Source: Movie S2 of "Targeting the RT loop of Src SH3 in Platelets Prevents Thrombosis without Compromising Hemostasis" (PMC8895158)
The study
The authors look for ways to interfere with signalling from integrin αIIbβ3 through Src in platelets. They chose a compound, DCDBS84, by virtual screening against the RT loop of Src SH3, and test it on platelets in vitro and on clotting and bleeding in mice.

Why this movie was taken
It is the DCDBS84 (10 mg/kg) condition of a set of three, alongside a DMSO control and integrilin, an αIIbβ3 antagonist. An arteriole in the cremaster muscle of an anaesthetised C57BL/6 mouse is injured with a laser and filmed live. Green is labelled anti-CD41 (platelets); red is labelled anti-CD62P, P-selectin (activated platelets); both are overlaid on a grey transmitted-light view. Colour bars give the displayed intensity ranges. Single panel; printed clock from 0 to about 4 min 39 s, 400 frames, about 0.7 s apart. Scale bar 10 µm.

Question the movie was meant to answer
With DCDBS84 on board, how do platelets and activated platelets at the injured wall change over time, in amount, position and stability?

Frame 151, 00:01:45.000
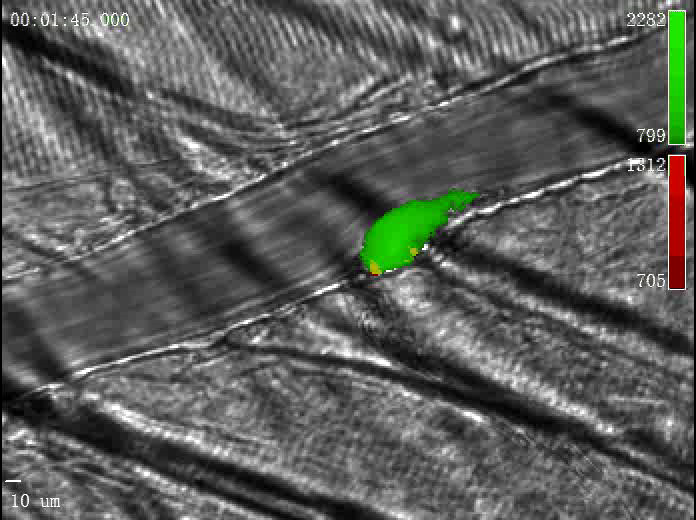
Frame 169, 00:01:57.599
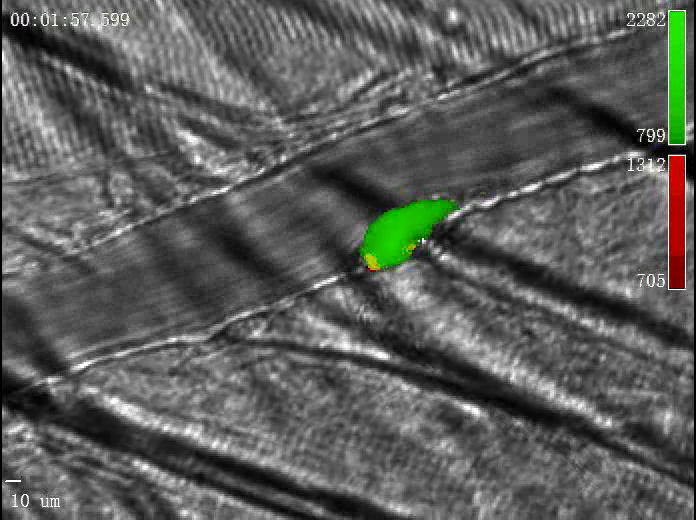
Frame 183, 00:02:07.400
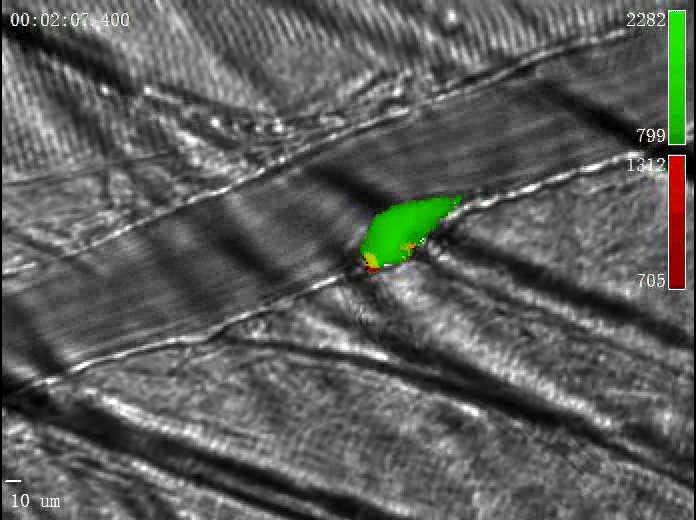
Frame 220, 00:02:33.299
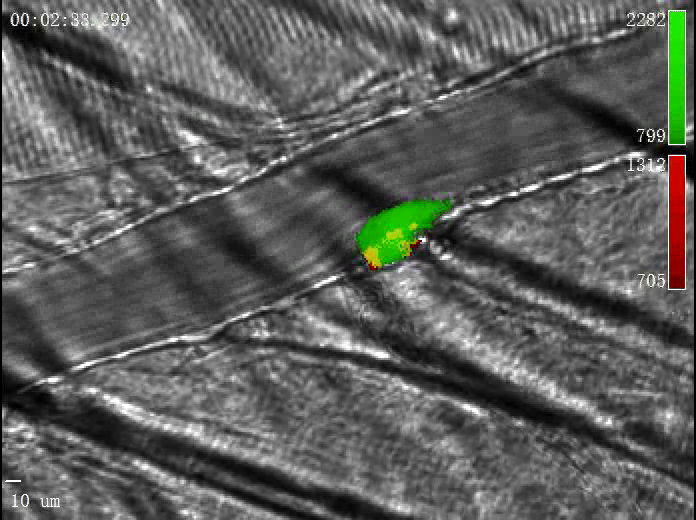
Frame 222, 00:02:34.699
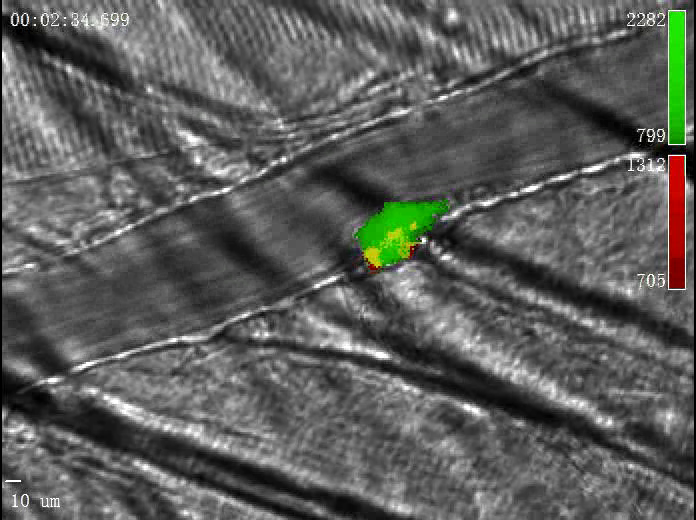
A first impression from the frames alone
Strong activation flanks the injury at two feet, with a CD62P-poor gap between them at the wall. Seen: CD62P first appears at two spots about 25-30 µm apart along the wall and stays there. Between them the wall-side platelets remain CD41-positive but mostly below the CD62P threshold; at about 240-255 s CD41-only signal still lies between the central CD62P band and the wall. CD41 also draws back from the wall there, uncovering a refractile strip. Known: the core-and-shell picture predicts the strongest degranulation closest to the injury. Inference: the spots may be the rims of the ablated endothelium, where living activated endothelium or tissue factor supplies the signal, while the middle lacks agonist, flow or antibody access. The thrombus may in effect stand on two feet.

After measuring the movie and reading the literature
Clot activation starts beside the laser scar
In one drug-treated mouse arteriole, the platelet activation marker showed at two wall spots on either side of a bright strip, probably the laser scar, with an unmarked gap between them for about two minutes; the gap later filled, abruptly when the picture was refocused, so it may be partly optical.

The tests that would decide this cannot be run here: the movie is a thresholded overlay with no optical sectioning mentioned, nothing labels endothelium, tissue factor or thrombin, and there is one thrombus per condition. The claim kept is therefore narrow.

In this thrombus CD62P first appears at two wall spots about 29 µm apart. In frames 112-260, 118 of 121 frames with both spots visible have a nearly CD62P-free gap between them, while CD41 fills it. The gap then becomes mixed: 19 of 75 frames in 261-335, 22 of 36 in 336-372, and 0 of 22 in 373-395. The first reader saw the early pattern correctly, and stopped just before it ended.

The gap is not placed at random. It lies over a refractile strip, about 18-32 µm against 17-31 µm on the same axis, which is visible from clock 0. I infer that the strip is the laser damage. That fits activation starting at its two borders, and it also fits an optical disturbance by the strip.

Two results pull in opposite directions. Against a fixed biological gap, CD62P over the strip is at most about 20% in the last sharp frames (358-359), then 95% when the picture returns at frame 374, and swings between 48% and 98% over the next five frames. Such swings are optical. The dimmed interval in between lasts about 10 s and hides the change itself. Against a purely optical gap, earlier sharpness steps changed the downstream spot but left the gap at 5% or less. A real delay over the strip therefore remains possible, at about 35%.

The DMSO thrombus starts at one upstream spot and becomes nearly continuous along the wall. It is not free of gaps: 8 of 277 usable frames have an inner gap of 8 µm or more, as a brief two-pronged arch. This weakens the idea that a gap is special to the treated thrombus, and no drug effect can be claimed. The integrilin movie has no thrombus to test.

The lasting "two feet" architecture is not established. A third lumen-side CD62P patch also becomes large.

The paper plots only total fluorescence. Fig S6c shows stills of this stage, too small to resolve the gap and without comment. The nearest opened paper describes pedestals 20-30 µm apart and punctate P-selectin in venous punctures; a laser-injury model places thrombin generation upstream. What remains new is the border-first order in one arteriole. I score it low.

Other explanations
(1) Real delay of degranulation over the strip, about 35%. For: the early gap survives the sharpness steps; slow filling in frames 260-335 from about 0.02 to 0.65. Against: abrupt losses and returns with recording steps; sub-threshold signal not recoverable. 
(2) Lasting two-foot anatomy with agonist from living endothelial rims, about 10%. For: spots sit at both ends of the strip. Against: gap positive in every frame 379-395; CD41 fills the gap; no endothelial, tissue factor or thrombin label; DMSO has one starting spot. 
(3) Red-only pixels at the feet are endothelial P-selectin, or platelets whose CD41 fell below 799; a contributor, not exclusive. CD41 area falls from 8,893 to 1,196 px between frames 126 and 354, so threshold loss is enough; endothelial staining untested. 
(4) Poor antibody access, about 5%: antibodies were infused 3 min before injury and CD41 labels the gap. 
(5) Noise or drift, below 2%: 118 of 121 registered frames.

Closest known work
PMC8445961 (opened), nearest: mouse jugular puncture wounds; platelet pedestals about 20-30 µm apart with gaps, P-selectin in local puncta rather than a defined core. Same: focal activated sites at similar spacing. Different: vein, through-hole, electron microscopy, real open space; here CD41 fills the gap. 
PMC13004377 (opened): model of laser-injured cremaster arterioles with thrombin generation placed in the upstream half of the injury. Same: upstream CD62P first. Different: core fills the injury zone, no two spots. 
PMC7664321 (review, opened): summarises Stalker et al., P-selectin-rich core under a poorer shell; original not opened. 
Left as new: border-first order on the two sides of a laser strip, in one thrombus.

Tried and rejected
Drift: registration plus a strip-anchored count. Noise: rejected by persistence. Late antibody delivery: rejected. A gap fixed to the end: rejected, 0 of 22 two-foot frames in 373-395. CD41 withdrawal creating the strip: rejected, strip in frame 1. My own first claim that the gap closed in one 0.7 s frame: withdrawn, since frames 372-373 had lost nearly all signal; the fair interval is about 10 s, from frame 359 to 374. My claim that DMSO shows no gap: narrowed to brief gaps. Focus as the whole explanation of the early gap: not supported. Cannot be run: raw CD62P below threshold, optical sections, endothelial or thrombin markers, more injuries.

